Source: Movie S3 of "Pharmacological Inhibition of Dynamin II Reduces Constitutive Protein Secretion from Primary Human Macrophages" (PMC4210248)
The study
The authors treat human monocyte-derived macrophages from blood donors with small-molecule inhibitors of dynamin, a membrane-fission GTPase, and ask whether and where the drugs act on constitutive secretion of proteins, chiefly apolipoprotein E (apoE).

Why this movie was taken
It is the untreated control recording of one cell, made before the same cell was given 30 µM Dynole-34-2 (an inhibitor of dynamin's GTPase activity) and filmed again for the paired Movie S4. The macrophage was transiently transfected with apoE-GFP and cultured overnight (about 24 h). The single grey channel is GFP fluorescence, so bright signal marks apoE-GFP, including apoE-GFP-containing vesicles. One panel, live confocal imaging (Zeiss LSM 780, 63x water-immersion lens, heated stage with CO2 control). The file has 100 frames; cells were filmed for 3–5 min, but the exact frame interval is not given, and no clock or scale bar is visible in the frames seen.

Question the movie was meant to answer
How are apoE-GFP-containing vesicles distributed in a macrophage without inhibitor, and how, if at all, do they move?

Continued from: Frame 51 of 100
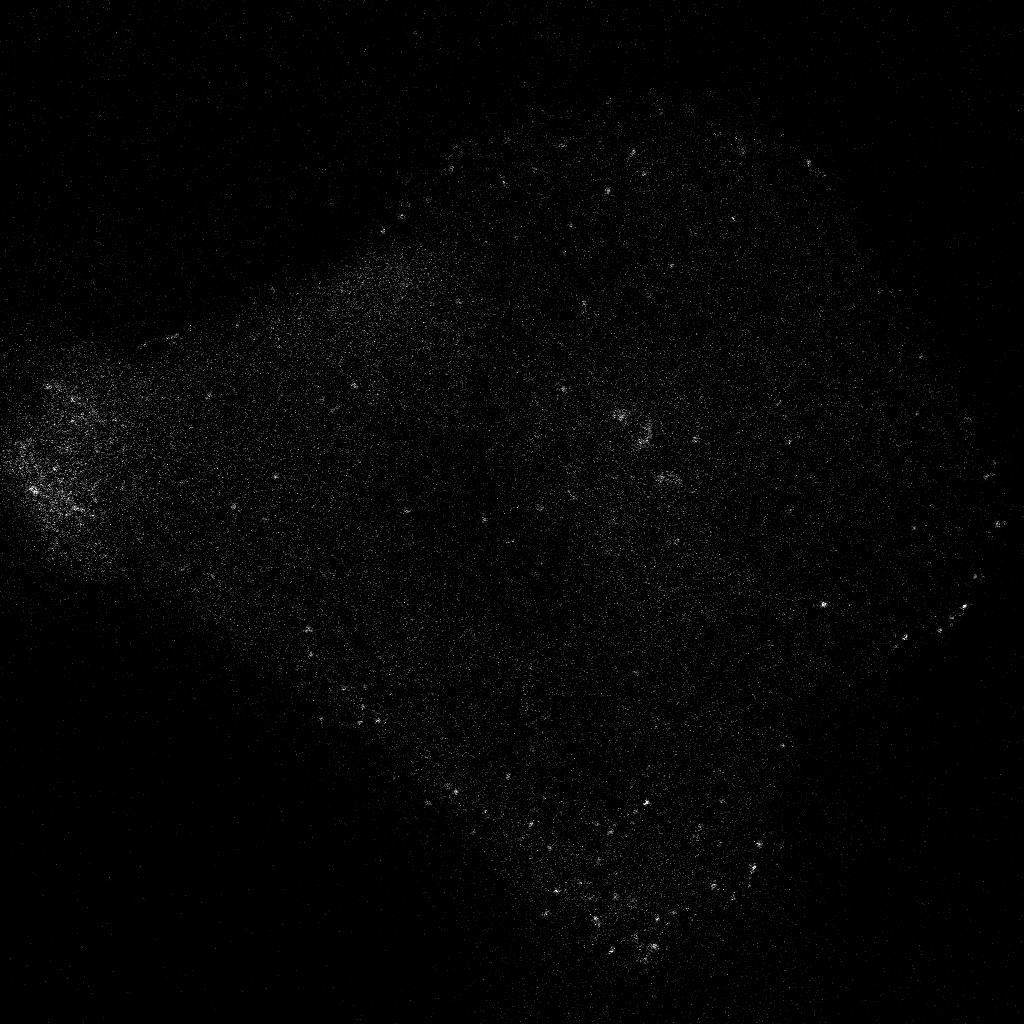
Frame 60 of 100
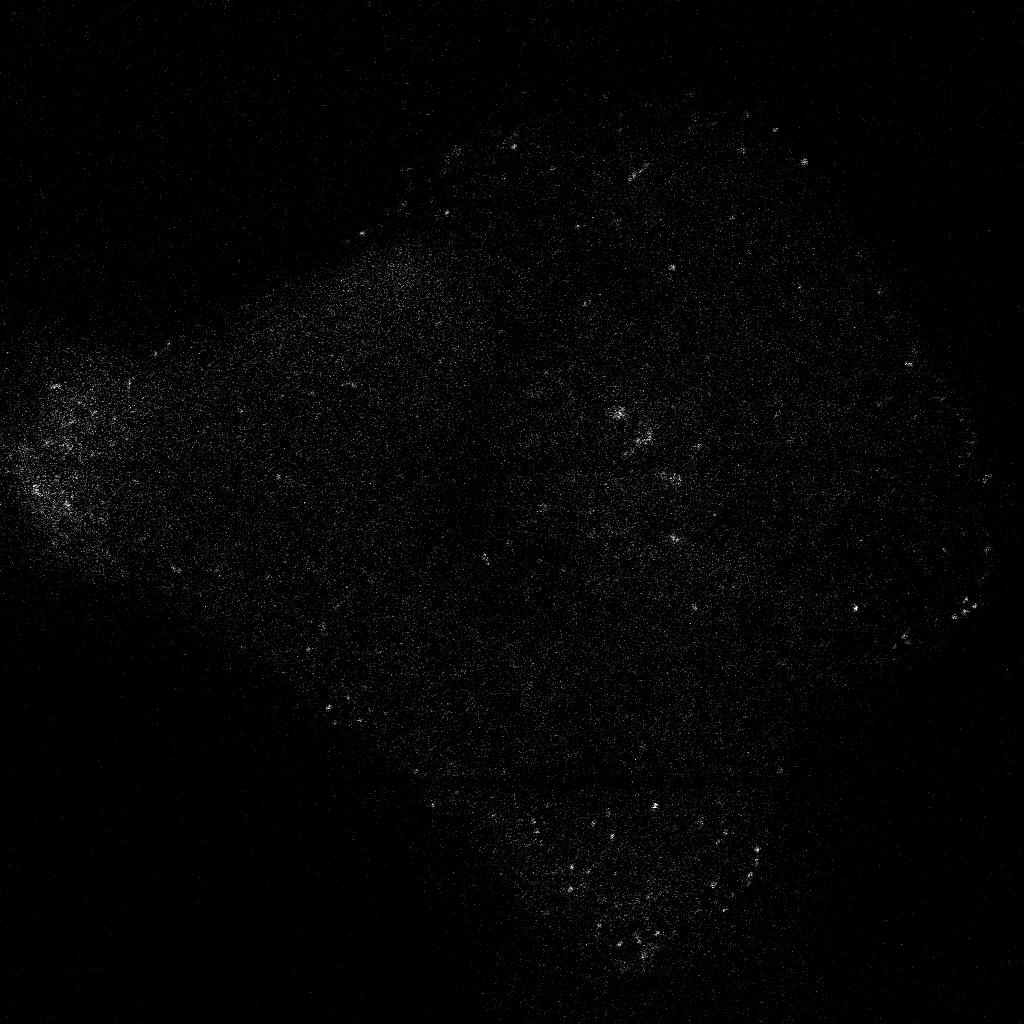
The macrophage is sending one apoE-GFP vesicle outward quickly while the reversing one parks again. A punctum first seen between the central patches and the far margin makes successive steps in nearly the same direction over the last few frames, ending just inside the margin. This nearly straight outward course fits kinesin on a microtubule and is what a secretory carrier would do, though a recycling vesicle carrying recaptured apoE would look the same. It is still bright at the end, so arrival near the membrane is not release.

The reversing vesicle takes two more outward steps early on, then stays within a very small area short of the margin, again probably through motor detachment, balanced motors or tethering. A stationary punctum in the upper interior brightens and dims in place, more like focus or sampling changes than delivery. The margin walker makes no further progress: of the two puncta near its route, one fades and the other stays fixed. The central patches and the bright protrusion vesicle hold position, and no fusion is identifiable.

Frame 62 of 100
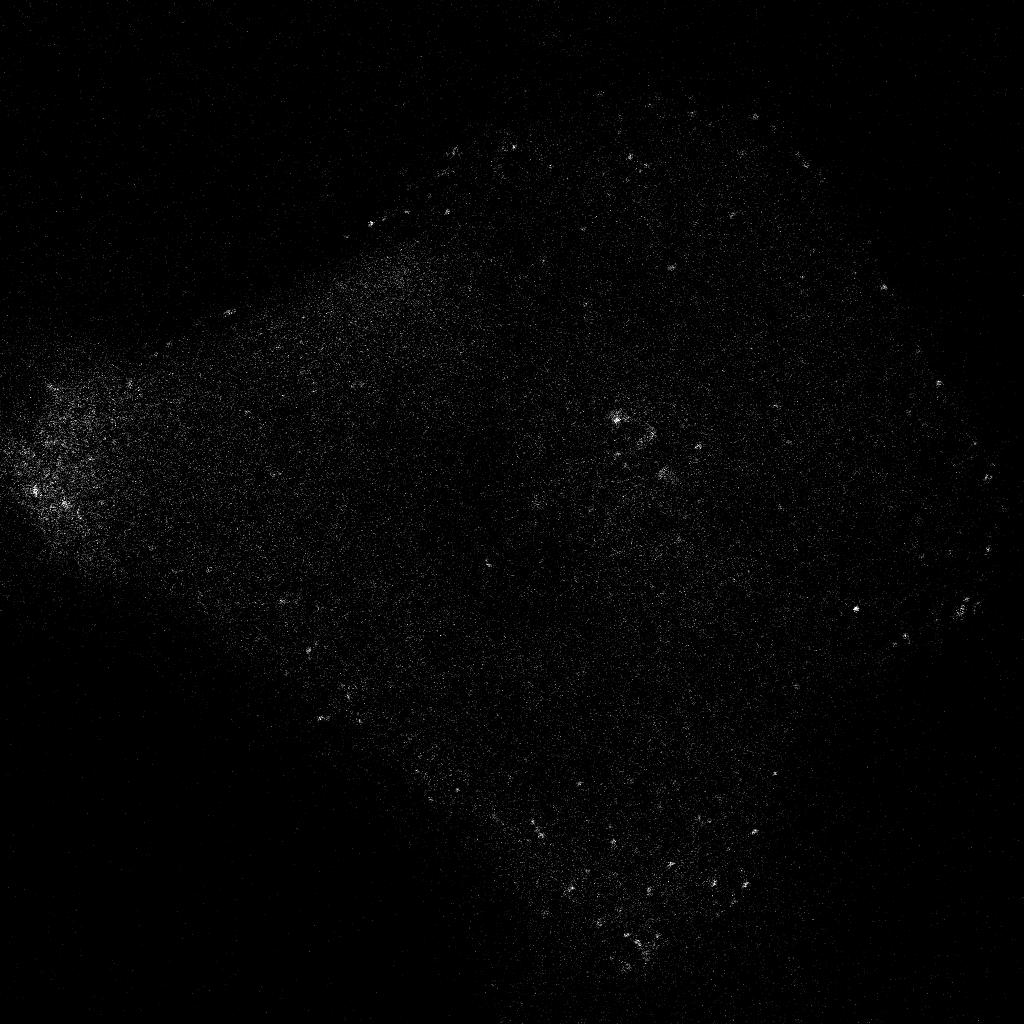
The macrophage is moving its bright protrusion vesicle, which had long stayed almost still, toward the tip. Its old position empties, and a similar apoE-GFP punctum appears about 5% of the field nearer the tip, then advances only slightly more. If this is the same vesicle, as its brightness suggests, a long step followed by a short one fits a tether letting go or a motor engaging, then stalling, so its long residence did not mean permanent docking.

The vesicle that had run out to the upper far margin does not stop there. It turns on reaching the edge and takes two equal steps along the rim, still bright. Arrival at the periphery therefore did not lead straight to fusion; the vesicle probably passed onto a margin-parallel microtubule or into cortical actin. The reversing vesicle stays parked, and the central patches keep their places, so whole-cell drift cannot explain either movement.

A punctum just below the central patches, prominent at the start of the interval, vanishes within one frame without visible spread. That could be defocus or a fast run as easily as fusion, so secretion remains unshown.

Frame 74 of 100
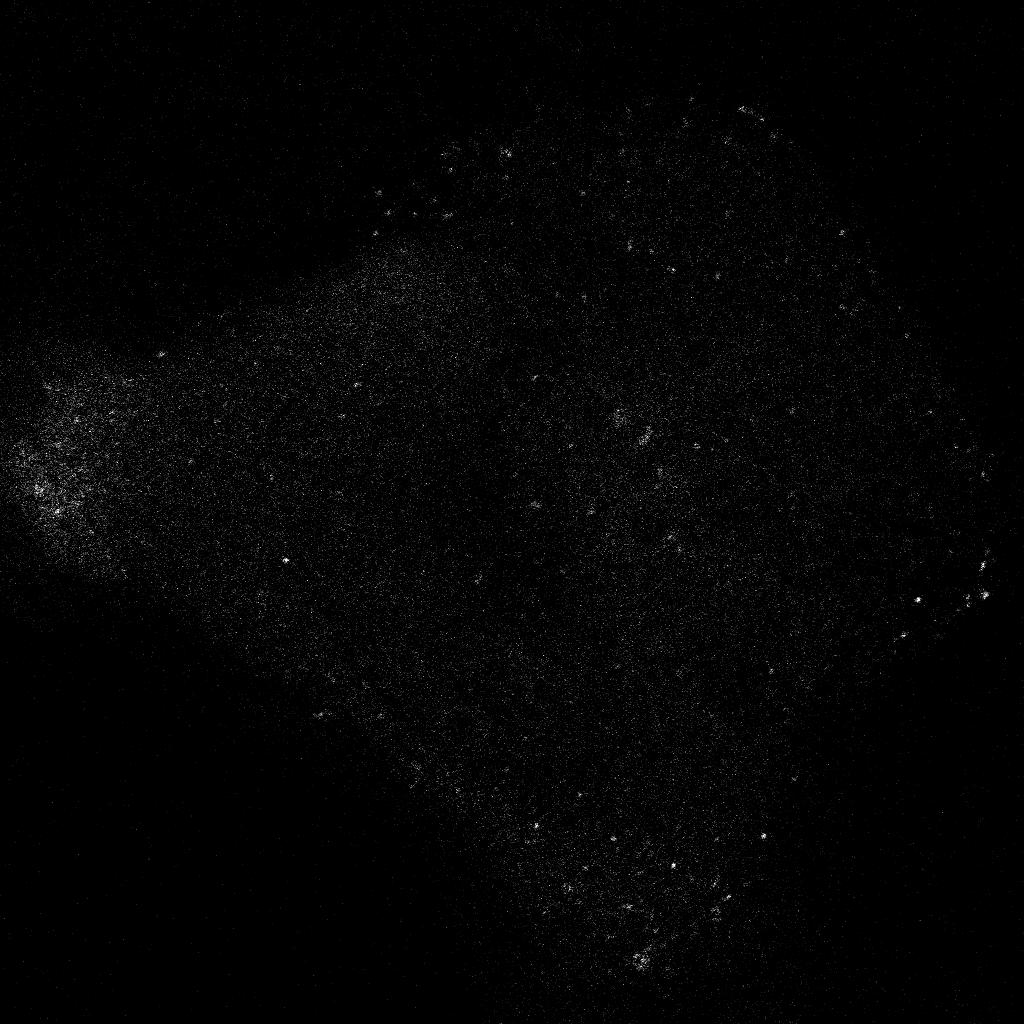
The macrophage is carrying one apoE-GFP vesicle far along its rim. The vesicle that turned at the upper far margin hesitates for a few frames, then follows the curved edge toward the protrusion in nearly every frame, covering about a fifth of the field's width, with its longest steps midway and slower ones at the end. It passes close to stationary rim puncta, so its identity late in the run is less certain. Such sustained one-way travel around a curve favours a motor on margin-parallel microtubules or cortical actin over diffusion.

The reversing vesicle also re-engages. It barely moves at first, takes four steps toward the far margin with a slight bend, then holds almost exactly still short of the edge, still bright. Repeated runs and pauses by one cargo fit intermittent outward pulling, perhaps by kinesin, and the final halt is not fusion.

In the tapered half, a bright punctum appears inside the cell and takes two steps, first toward the tapered end and then toward the margin. At the protrusion's tip several puncta draw into a compact cluster, while other protrusion vesicles and the central patches largely keep their places, arguing against whole-cell drift. No fusion is identifiable.

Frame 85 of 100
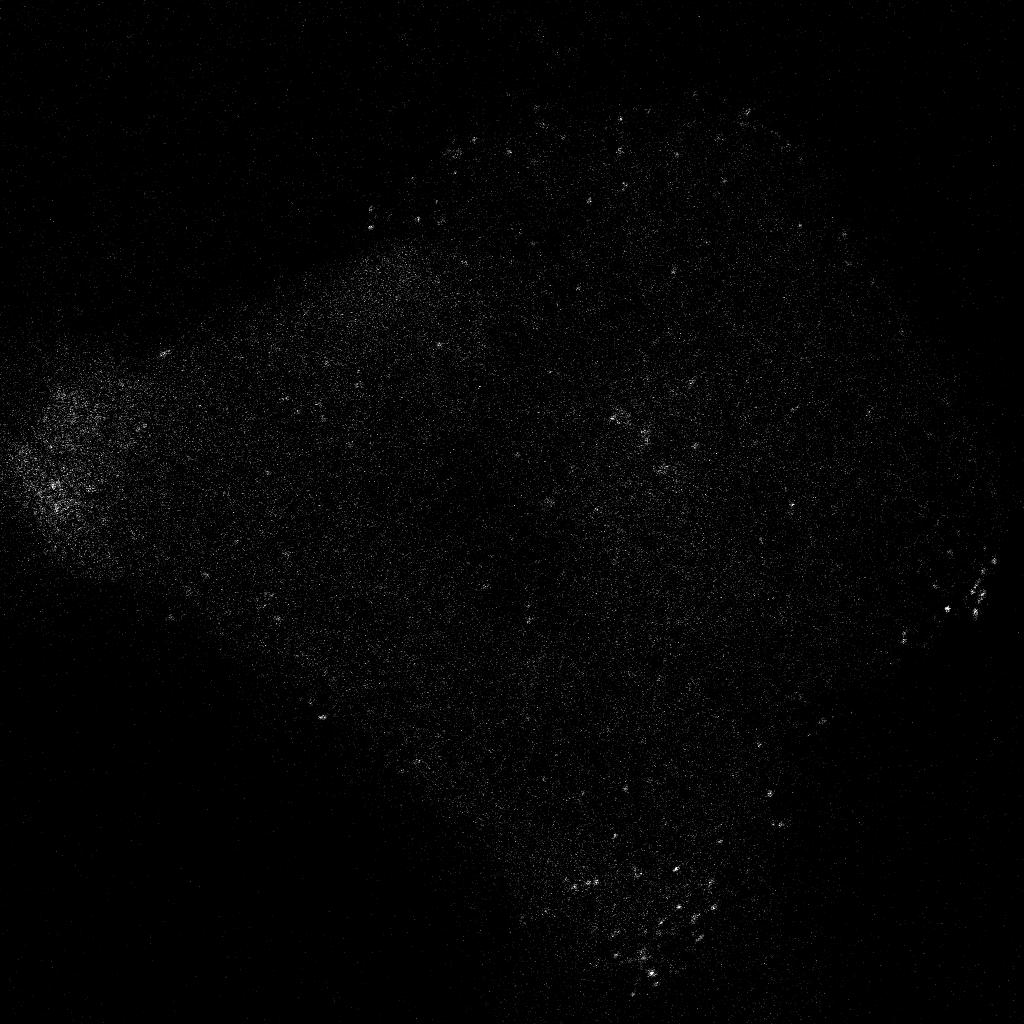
The macrophage is running traffic in both directions within the broad protrusion. An apoE-GFP vesicle enters from the interior and heads toward the tip in several consistent steps, slowing until it is lost among the crowded vesicles there. Its steady course favours motor transport, perhaps by kinesin. Meanwhile a bright punctum on the protrusion's far edge holds, steps back toward the base, pauses, and makes a shorter step the same way. Opposite movements so close together rule out drift and suggest different motors or differently oriented tracks. On the protrusion's near side, a long-still vesicle starts creeping toward the tip.

The reversing vesicle makes another outward step toward the far margin and halts again, so its earlier stop was not final docking. In the tapered half, the recently arrived punctum stays fixed for most of the interval, then dims and probably runs on toward the tapered end in steps before it is lost. Its disappearance from its parking place is thus better explained by renewed transport than by fusion. The central patches largely keep their places, and secretion remains unshown.

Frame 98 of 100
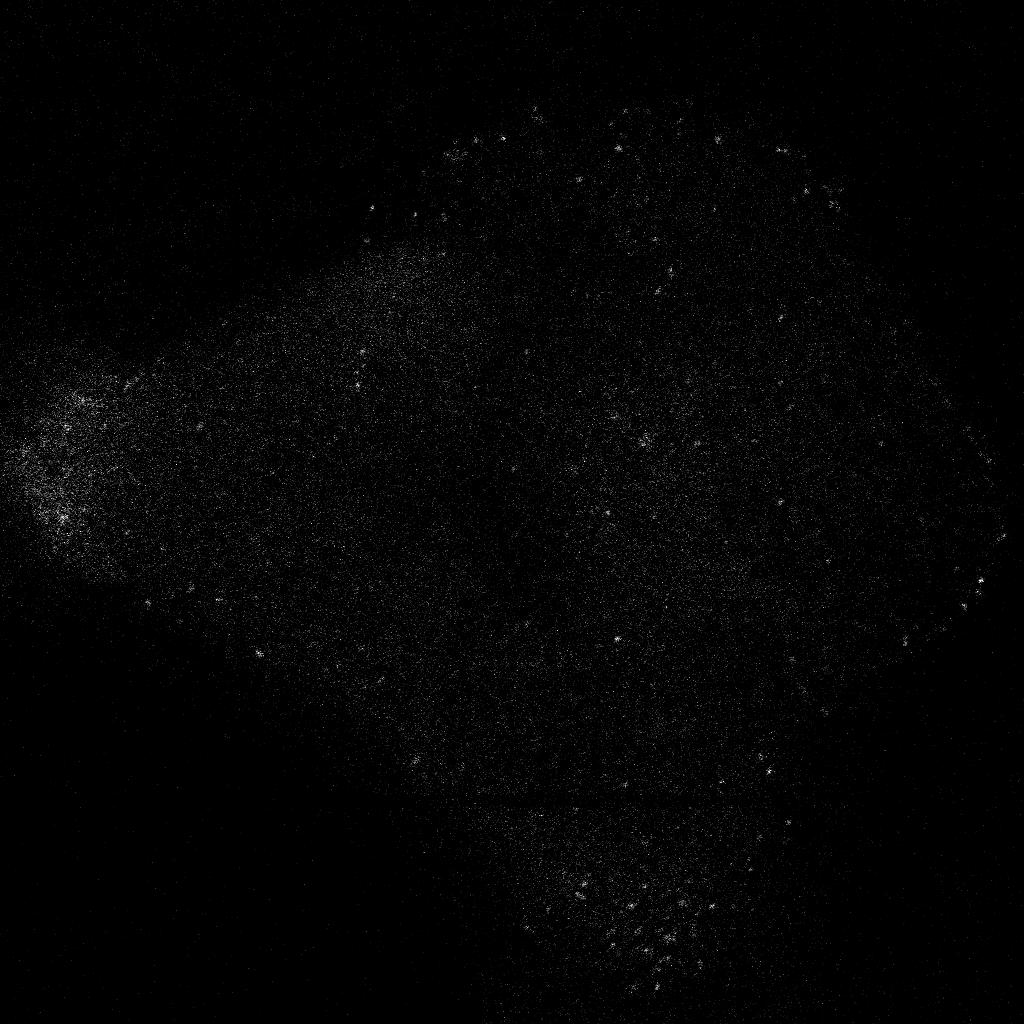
The macrophage is carrying one apoE-GFP vesicle along its edge. A bright punctum on the margin between the broad protrusion and the tapered end holds still at first, then steps toward the tapered end in almost every frame of the second half of the interval, following the rim for about 8% of the field. The steps vary in length but never reverse, and an interior vesicle in the tapered half stays fixed, so drift is excluded. Such one-way progress favours a motor, probably on margin-parallel microtubules or cortical actin, and adds a second clear rim run to the one along the far margin.

Just inside the far margin, the reversing vesicle shifts toward the protrusion, holds, edges further the same way, then probably turns back along the edge in larger steps. Reaching the periphery therefore still does not commit it to fusion. Bright puncta at the protrusion's extreme tip have become several times more numerous than at the start, through delivery, a spreading tip or a change of focus. One central patch persists while its neighbours dim, probably through focus.

Without inhibitor, peripheral vesicles alternate pauses with inward, outward and rim-parallel runs. No fusion is identifiable, so this recording shows trafficking rather than secretion itself.

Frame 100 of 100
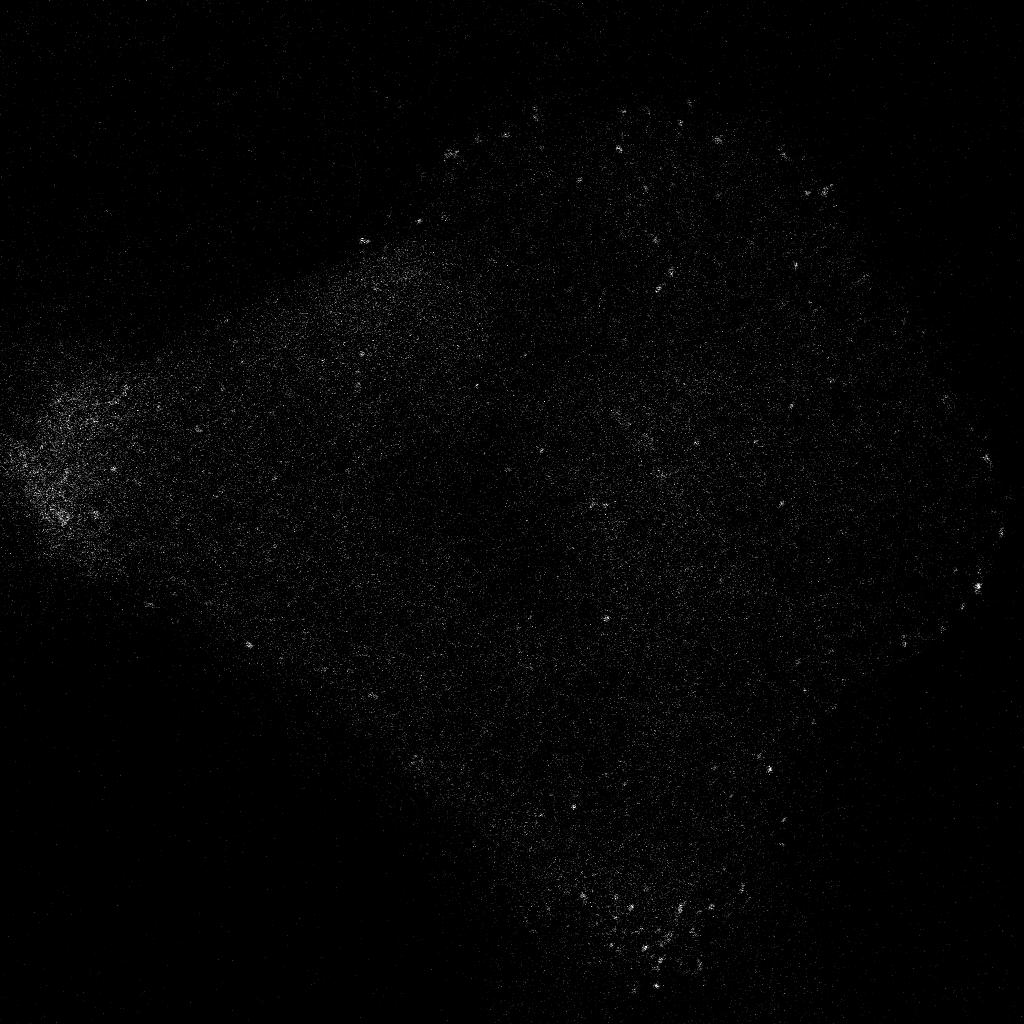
The macrophage ends the recording with apoE-GFP vesicles still moving in several directions. The margin punctum between the broad protrusion and the tapered end takes two more nearly equal steps along the rim, extending its one-way run and favouring a motor over diffusion. On the opposite margin of the tapered half, another punctum probably follows the rim the same way and ends on or beside a faint stationary one; overlap cannot be told from docking or merging.

Inside the far half, a vesicle probably makes a long step then a shorter one toward the upper margin, while a punctum below the central patches starts slowly, then shifts further inward. The bright far-margin vesicle barely creeps, and others at the protrusion's base and in the upper interior stay fixed, ruling out drift. The last clear central patch dims, perhaps through focus.

The untreated baseline is therefore intermittent, multidirectional transport among many paused peripheral vesicles. No fusion is identifiable, and dynamin's role remains untested here.

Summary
This macrophage makes apoE-GFP and holds much of it in discrete vesicles at its periphery: roughly 45% of the bright puncta lie in the outermost quarter of the cell's visible area. From other work, apoE passes through the ER and Golgi and is carried to the plasma membrane, but some is recaptured and recycled [PMC3251589], so a vesicle's direction does not reveal its origin. No clock is visible; if the 100 frames span the stated 3–5 min, each lasts roughly 2–3 s.

At frame 1 puncta already line the margins and cluster in the broad protrusion. Between frames 5 and 17 two vesicles run inward, one by stop-and-go steps, and both stop. From frame 24 the stop-and-go vesicle probably runs back outward along the same line. Frames 22–27 also show outward steps along the protrusion. A second vesicle steps inward around frame 34, parks, then reverses outward from about frame 48 in repeated runs and pauses. Another runs outward in frames 57–60, turns at the far margin and follows the rim until about frame 74. Frames 74–100 add opposite movements within the protrusion and a second rim run. Neighbours that stay fixed argue against drift. Motors on microtubules, with cortical actin near the edge, probably drive this. The peripheral pattern persists to the end.

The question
Without inhibitor, apoE-GFP vesicles are spread through the macrophage but are conspicuous along its margins and in the broad protrusion, with fewer inside (frames 1, 22, 51, 74 and 100). Many stay paused or jitter, while some make intermittent runs inward (frames 5–17), outward (24–27, 48–79) or along the rim (61–74, 89–100). The movie answers this qualitative question clearly for one cell; a second untreated cell (Movie S1) also has puncta along its edge. It answers only partly on mechanism and routes: speeds cannot be calibrated, vesicles leave the thin optical section, and some identities are probable only. Fusion is not identifiable, and a brief release could fall between frames, so secretion is not shown. Dynamin's role needs the comparison with Movie S4.

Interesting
1. Two vesicles reverse from inward to outward travel: one retraces its own path within a few frames (frames 23–27, probable identity), the other after a long pause (34–51, fairly certain). They could carry opposing motors or switch tracks. Vesicles bearing both dynein and kinesin reverse without added regulators [PMC10662051], and secretory carriers themselves sometimes run inward on dynein [PMC7710357], so direction alone may not separate secretory from endocytic cargo. The mechanism here is a guess. Test with faster volumetric tracking, labelled microtubules, and dynein or kinesin-1 inhibition.

2. One vesicle reaches the far margin and, instead of disappearing there, follows the rim for about a fifth of the field (frames 57–74). Another makes a shorter rim run (89–100), and a third only a brief burst (39–42). They could be sampling the membrane for fusion sites, or following curved microtubules, cortical actin or moving membrane. Movement is clear; its purpose is unknown. Test with TIRF imaging, tubulin and actin labels, and nocodazole or latrunculin.

3. Bright vesicles build up at the protrusion's extreme tip, from about one per frame early on to five or six by the end, with a compact cluster at frame 74. Diffuse signal there also moves outward, so the tip may be extending or coming into focus rather than only receiving vesicles. This could be a reservoir, a secretion site or recaptured apoE. The increase is clear, its cause and function are not. Test with pH-sensitive apoE, which would report fusion, a membrane label, added labelled apoE, and Rab11 or EEA1 staining.

